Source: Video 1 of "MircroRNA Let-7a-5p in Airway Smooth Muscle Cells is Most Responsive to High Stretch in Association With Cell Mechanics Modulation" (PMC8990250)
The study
The authors culture primary human airway smooth muscle cells, transfect them with let-7a-5p mimics (to raise its level), inhibitors (to lower it) or matching scramble controls, and examine cell shape, stiffness, traction force and migration.

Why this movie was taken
The frames match the scratch-wound assay of horizontal migration. A confluent monolayer in a 6-well plate was transfected, scratched with a sterile micropipette tip, washed with PBS and imaged on a Zeiss Cell Observer with CO2 and temperature control. The view is a single grey-scale transmitted-light panel with no fluorescent marker; the scratch runs across the frame, with cell layers above and below. The movie has 13 frames. The paper reports observation over 24 h, but no clock, frame interval or scale bar is given for this file. The caption does not name the condition, so it is unsure whether these cells received mimics, inhibitors or a scramble control.

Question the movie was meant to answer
How do the cells at the edges of the scratch, and the cell-free area between them, behave over time under this treatment?

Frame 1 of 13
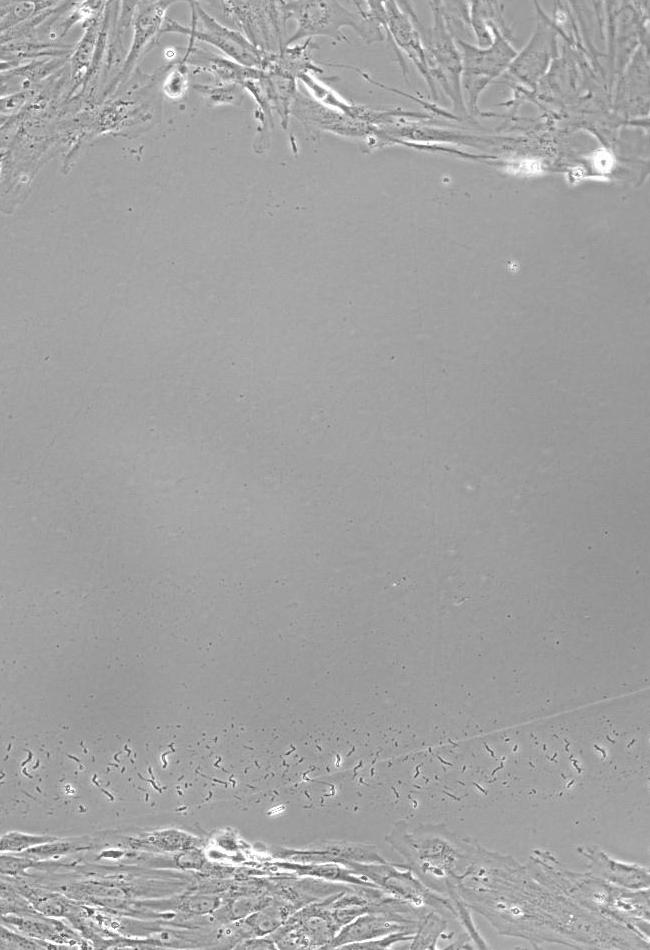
Airway smooth muscle cells are contractile, spindle-shaped cells that wrap the airways, and in culture they pack into aligned sheets, tied to the dish through focal adhesions and tensed by actin-myosin stress fibres. Scratching the sheet removes neighbours on one side. In such assays, edge cells usually respond by pushing actin-driven lamellipodia into the free space, gripping it with new adhesions and pulling the body forward by myosin contraction. Because let-7a-5p can repress many mRNAs, changing its level might alter this cycle; the condition here is not stated.

The wound is still fully open, with no cell bodies in its middle. The two margins start out differently. Many upper cells point their long axes into the gap, and a few already end in thin tips there, whereas most lower cells lie parallel to the wound and would probably have to turn or extend sideways to enter it. One lower cell is already spread into a broad, thin sheet at the edge. Phase-bright, rounded cells on both margins are thick and poorly spread, probably injured or detaching after the scrape. The short curled fragments beside the lower margin lie on ground crossed by a straight scratch line, so they could be plastic scored or shaved by the pipette tip as easily as matrix or cell remnants; nothing here identifies them.

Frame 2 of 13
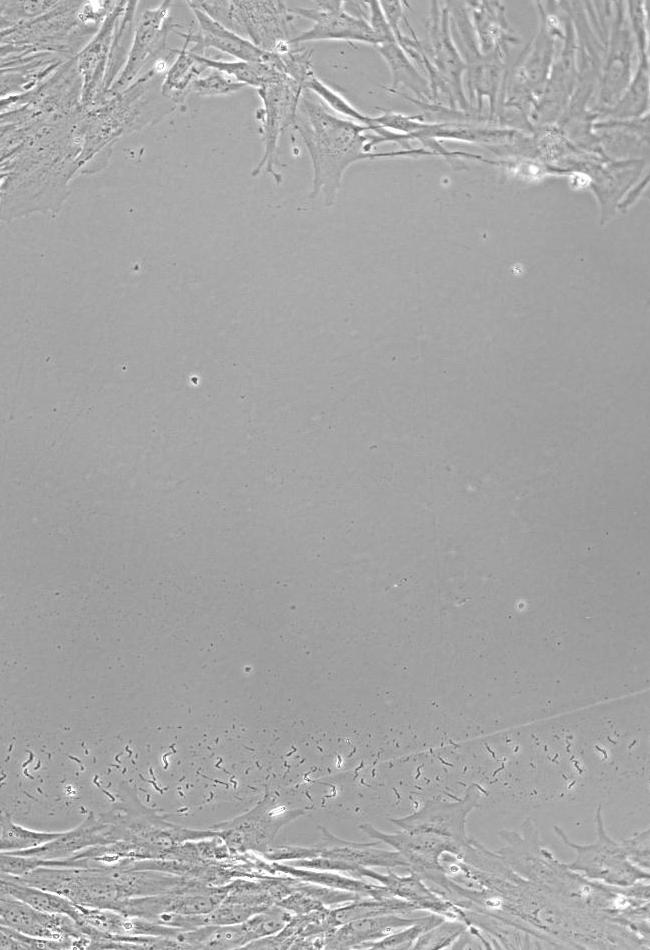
Cells on both margins have entered the protrusive phase of migration, while the middle of the wound stays empty. Along the lower edge, cells that lay parallel to the wound now push thin, broad sheets out of their flanks, several drawn into points that reach the fragment zone. So they enter sideways, with most of the layer behind them still aligned along the wound. On the upper edge, a mid-margin cell has flattened into a wide body with a forked front.

Branched actin probably drives these sheets. The smooth concave edges between their points suggest actomyosin tension held at adhesive tips, although adhesions are not labelled. Losing neighbours on one side probably freed these flanks to extend.

One rounded cell at the upper right margin is gone from its place, and a flat, pointed cell now lies beside it; it either detached or respread, so rounding need not have meant injury. The fragments have mostly stayed put, so they are stuck to the dish.

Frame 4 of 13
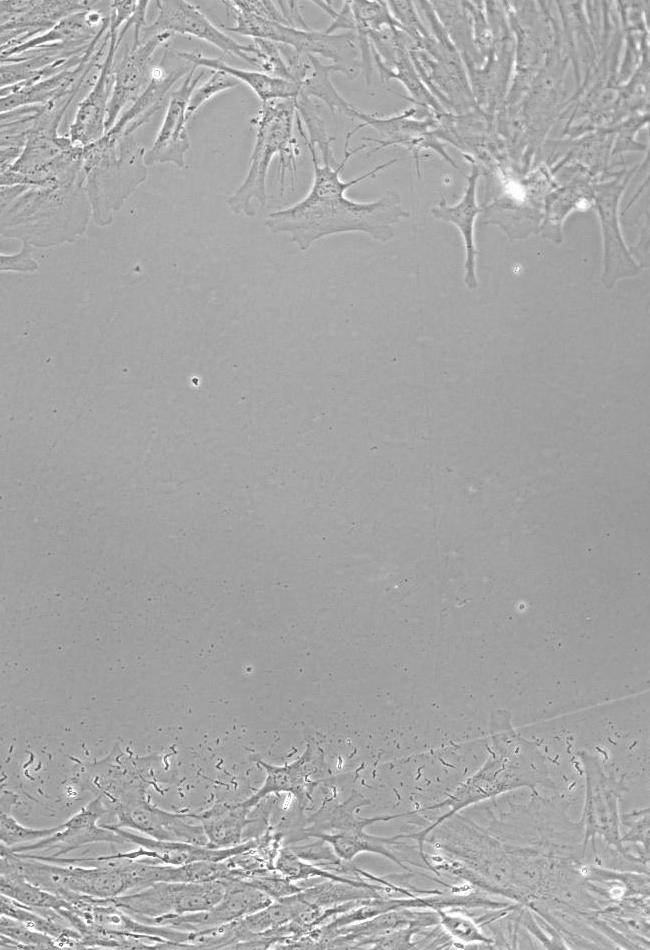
Leading cells have gone from protruding to crawling, and many are loosening from the sheet as they do so. The forked upper mid-margin cell has widened its front into a broad fan, with its body now behind it and thin tails stretching back toward the layer. That front-rear polarity fits branched actin pushing ahead while myosin contraction drags the body and strained rear adhesions hold on as tails. To its right, the slender cells that bridged the margin have come apart; one swung diagonally and now a narrow spindle points straight into the gap. Probably, losing those side attachments freed it to turn.

Below, cells now extend over the fragment zone, and one broad front passes its outer edge while a long tail trails back to the layer. The fragments are therefore no barrier. Gaps opening behind these leaders suggest loosely coupled, mesenchymal migration. The upper left edge behaves differently: its cells spread side by side in thin, broad lamellae with an almost unbroken front, so loss of neighbour contact is not needed to advance. The centre remains empty.

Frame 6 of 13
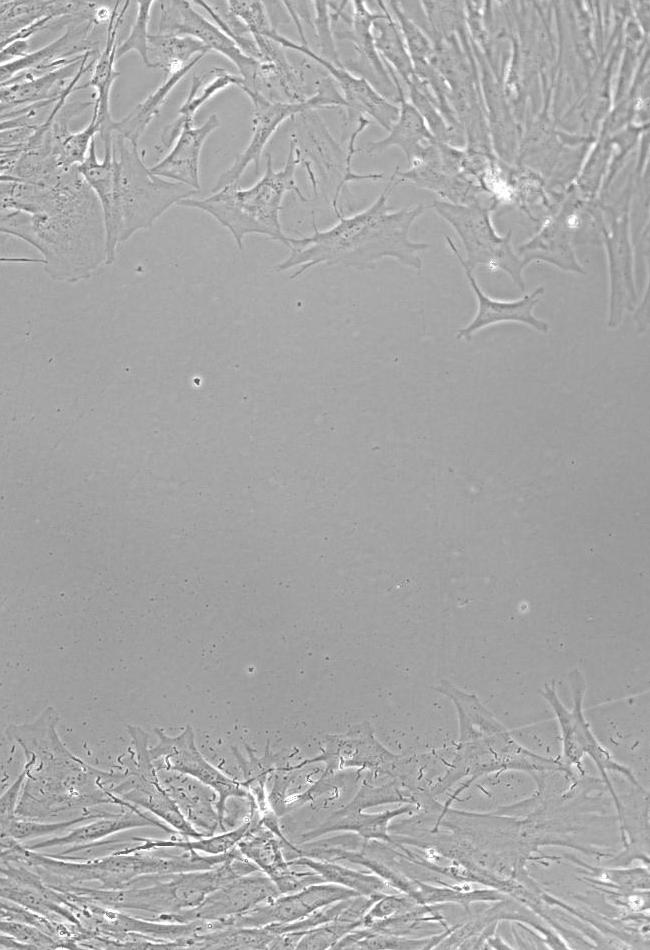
Migration is becoming individual at the upper right edge, while the lower layer is turning into the wound. The upper right spindle has crawled clear of its neighbours, its narrow tip spreading into a wide front with two pointed corners and a thin tail behind. It advances without a sheet pulling it, so its own adhesions and contractility are probably enough.

The mid-margin fan cell gains far less ground: its long axis now lies more along the margin, its body is drawn out, and the next cell has moved up to meet its side. Contact may be limiting its protrusion there, although random repolarisation would look similar.

Below, more leaders stand across the wound, their tips at or beyond the fragment zone. The far-right one has lengthened into a forked front with a long tail, so front extension is outpacing rear release. The earlier broad leader has carried its body further into the fragment zone, while its front pushed ahead and swung sideways toward the middle of the margin; it advances, but holds its direction loosely. The centre is still empty.

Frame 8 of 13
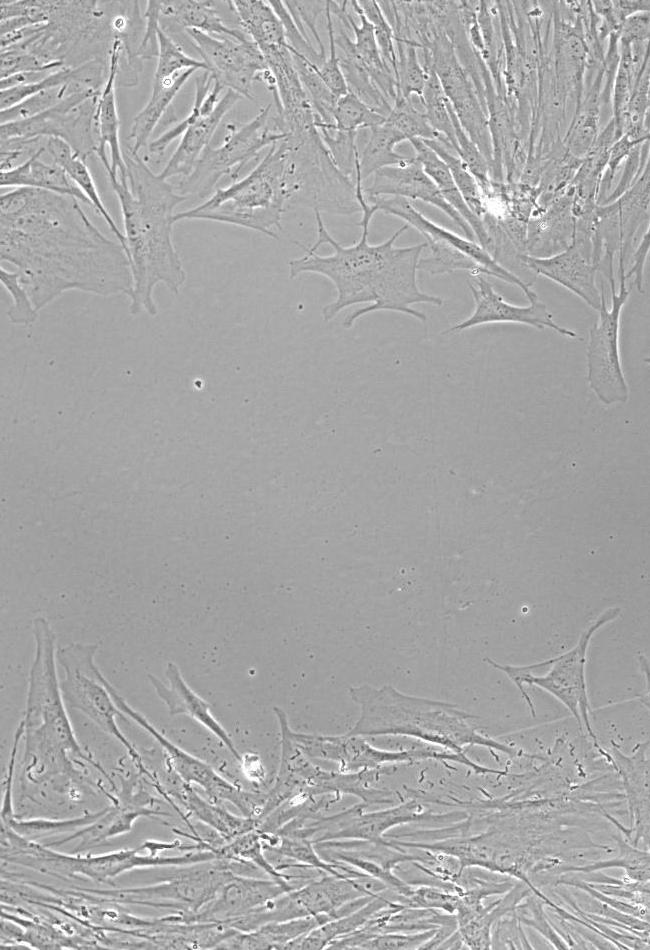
Leaders now differ mainly in how long they hold a direction. The upper right spindle, which had crawled free, stretched out along the margin until one end touched the neighbour on its right; it has since pulled away, shortened and gained no further ground. Contact inhibition of locomotion, in which touch locally suppresses protrusion, would explain this, although spontaneous repolarisation remains possible. The touched neighbour kept going, and its broad, blunt front with a thin trailing tail is now the furthest advanced on that side.

The mid-margin fan cell has re-formed a wide sheet toward the gap while still tethered behind, so its earlier stall was temporary.

Below, the far-right leader has brought its body forward, so contraction is catching up with front extension, though its tail still holds. Several left-hand cells have lengthened well past the fragments, whereas the broad mid-margin leader lies along the wound again. Both margins advance unevenly, and the centre is still empty.

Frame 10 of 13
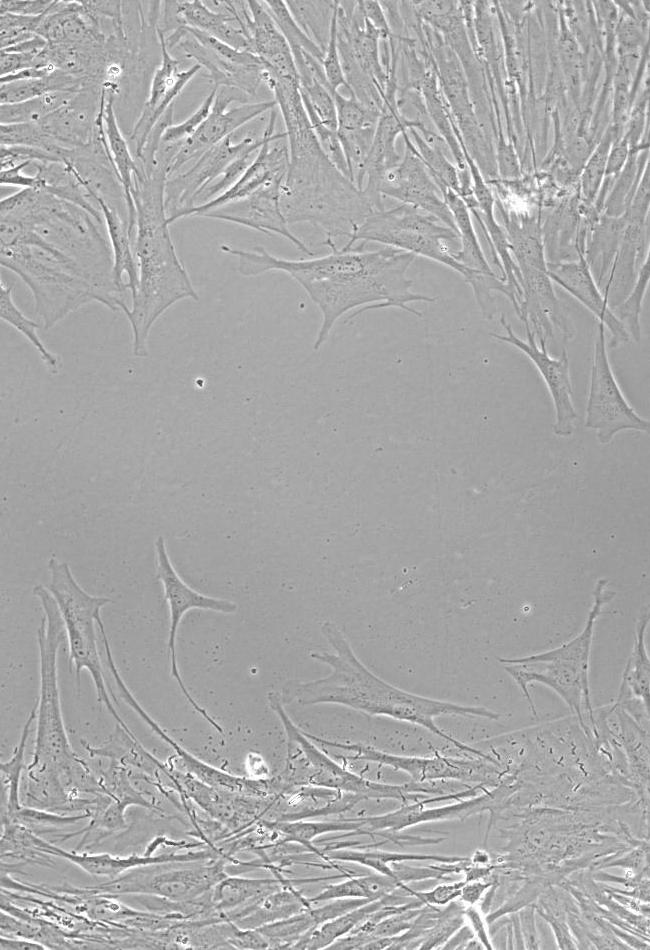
Stalled cells are repolarising into the wound, so the earlier pauses were reversible. The upper right spindle shifted toward the neighbour it had touched, then pushed a new front into the gap and drew in much of its old sideways process; its tip is now almost level with that neighbour's. Moving closer weakens my contact-inhibition explanation, although the new front does point into free space. Slender cells have moved up behind it, so a leader can be followed without a tight sheet.

The mid-margin fan cell has lost its rear tether and merged several points into fewer, longer ones, yet gains little ground, probably because its protrusions compete in different directions.

Below, a small spindle has left the layer entirely: its front forks and its long tail, which had reached back to a rounded cell, now ends free on the dish, probably through myosin contraction and adhesion turnover. The broad mid-margin leader has turned back into the wound.

Well behind the right part of the lower margin, a widely spread cell has recoiled into a narrow, thick, phase-bright wedge beside other contracted bodies, and a bare hole has opened in the layer. Adhesions giving way under contractile tension would explain this best, although rounding for division or injury cannot be excluded. The gap is narrowing unevenly, with its centre still empty.

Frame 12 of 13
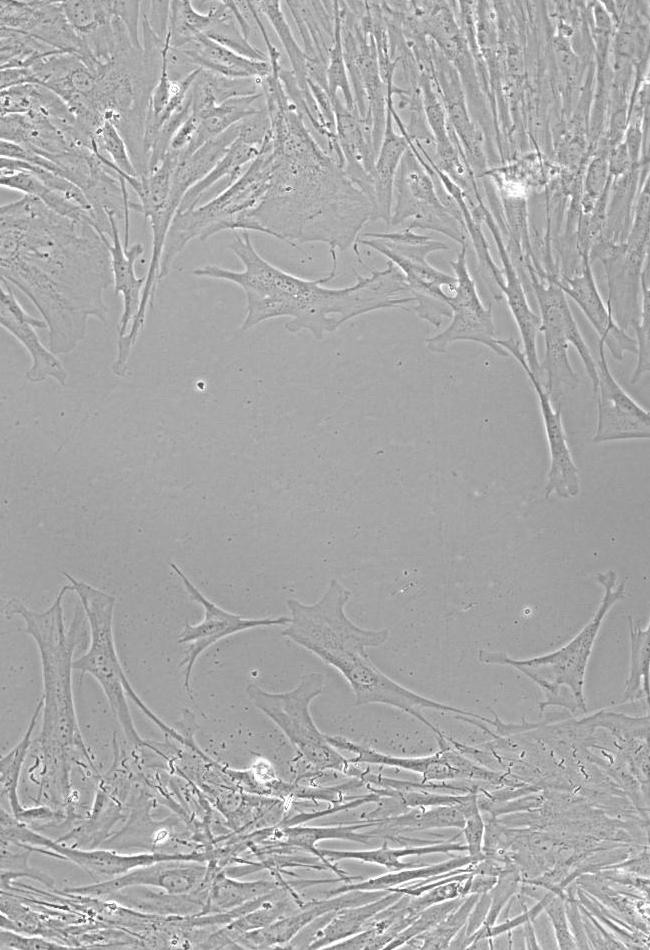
Leadership is changing hands, because most cells keep reshaping but only a few hold a direction into the gap. The upper right spindle is now persistent: it has lengthened steadily into the gap and passed its stalled, broad-fronted neighbour. Cells have closed in behind it, one spreading a wide front beside its rear, so it is more a stream leader than a lone cell. Contact at its rear may favour protrusion at the free end, though this is not tested here.

The small free spindle below shows that release from the layer does not guarantee progress. Its forward tip has slipped back slightly, its tail has shortened, and its side process has grown until it meets the broad mid-margin leader. That leader has advanced with a lobed front, and a slender cell behind it has fanned out. Further back, cells have respread over the hole left by the recoil, one of them lying across its neighbours, so the layer repaired that break quickly.

The upper mid-margin fan cell is not idle but migrating the wrong way for closure. It lost its long gap-ward point, kept its process along the margin and moved its body four to five times as far in that direction as toward the gap, with its opposite end still drawn out toward neighbours. The wound is narrowest at the right, but no cells bridge it.

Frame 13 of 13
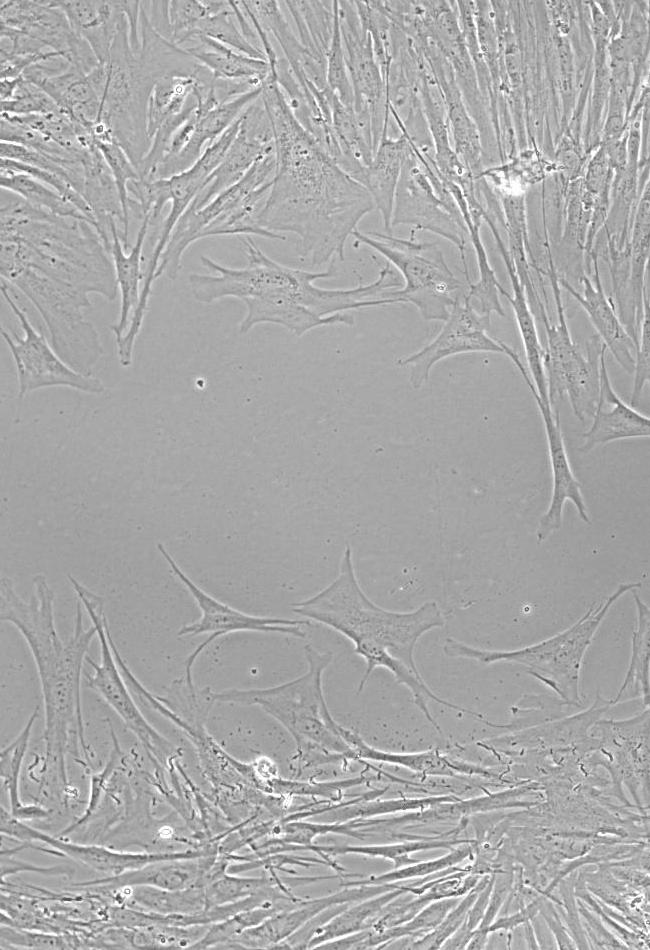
The wound ends the movie open, narrowed by a few persistent leaders while other cells spend their protrusions sideways. The upper right spindle advances again and its tip splits into two points, probably two adhesion sites sharing the pull. A cell beside its rear sends a broad front into the gap, while the broad-fronted neighbour still gains nothing.

Below, the mid-margin leader makes the clearest gain on that side: its body moves up behind a pointed, multi-cornered front and its tail thins, as expected if myosin contraction is catching up with protrusion. The small free spindle, still meeting this leader, has re-extended its tip, so its slip was temporary and contact has not stopped either cell. The far-right leader instead stretches along the margin, its front bending toward a neighbour.

Cells that spend their extension along the margin are still protruding, so unsteady direction may slow closure as much as weak protrusion does; the frames show shape and position, not the strength of either. No cells bridge the gap, and because the condition is not stated, none of this can be assigned to let-7a-5p.

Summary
Airway smooth muscle cells close a wound by repeating a cycle of polarisation, actin-driven protrusion, adhesion, myosin contraction and rear release (PMC5559796). None of these molecules is labelled here, so the cycle is inferred from cell shape. The file has no clock, so times are frame numbers; the paper's 24 h cannot be confirmed for it.

At frame 1 the wound was empty and filled about 70% of the view, with many upper cells pointing into it and lower cells mostly lying along it. By frame 4, edge cells had spread fans and points, and some trailed tails back to loosening layers, while the upper left edge advanced as an almost unbroken lamella. By frame 8, many lower leaders had turned across the wound and crossed the fragment zone, while an upper right spindle stalled along the margin. It repolarised by frame 10, when a small lower spindle had left its layer completely and recoiling cells had opened a hole behind the lower margin. By frame 13 the upper spindle headed a stream of slender cells and the lower mid-margin leader had advanced, while the upper mid-margin cell had mostly moved along its margin. Bare ground fell to about 27% of the view, but the wound stayed open.

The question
The movie answers the question partly. It shows clearly how the edges behave: many cells enter the free area as loosely connected, mesenchymal leaders (frames 4 and 8), stretch, stall and turn (frames 8 and 10), and sometimes release completely (frame 10), while the upper left keeps a more continuous front. The cell-free area shrinks from both sides but unevenly, most at the right, and opposing cells have not joined across it at frame 13. The fragments hold their positions to the end, even under cells, so they neither block migration nor show matrix being dragged.

It does not show what the treatment did. This movie keeps about 0.4 of its starting gap, like Video 2, whereas about 0.3 or less remains in Videos 3 and 4, and in Video 4 cells from the two sides meet. No video's condition is known here and each is a single field, so this difference cannot be assigned to let-7a-5p. Without a clock or scale, speed cannot be given, and unmarked cells leave the contribution of division untested.

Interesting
1. Cells protrude vigorously but often not into the gap. Between frames 8 and 13 the upper mid-margin cell's body moved about four times as far along the margin as toward the gap, so direction may limit closure as much as protrusion does. The sideways movement is clear; the limit is a moderate guess. Tracking nuclei for persistence and speed, with a Rac activity reporter, would test it.

2. A leader can acquire followers. The upper right spindle was nearly isolated at frame 6 but has slender cells lined up behind it at frame 13. Rear contact could steady its front, or followers could simply use the same path. The stream is clear; the cause is uncertain. Laser removal of followers, or N-cadherin blockade, would help separate these.

3. The layer behind the edge can break and repair. By frame 10 a spread lower cell had recoiled into a bright wedge and bare ground opened beside it; by frame 12 cells had covered it. Contractile tension beating adhesion is my best guess, with low confidence, since injury or rounding for division could look similar. Traction imaging, myosin inhibition and a nuclear marker would test it.

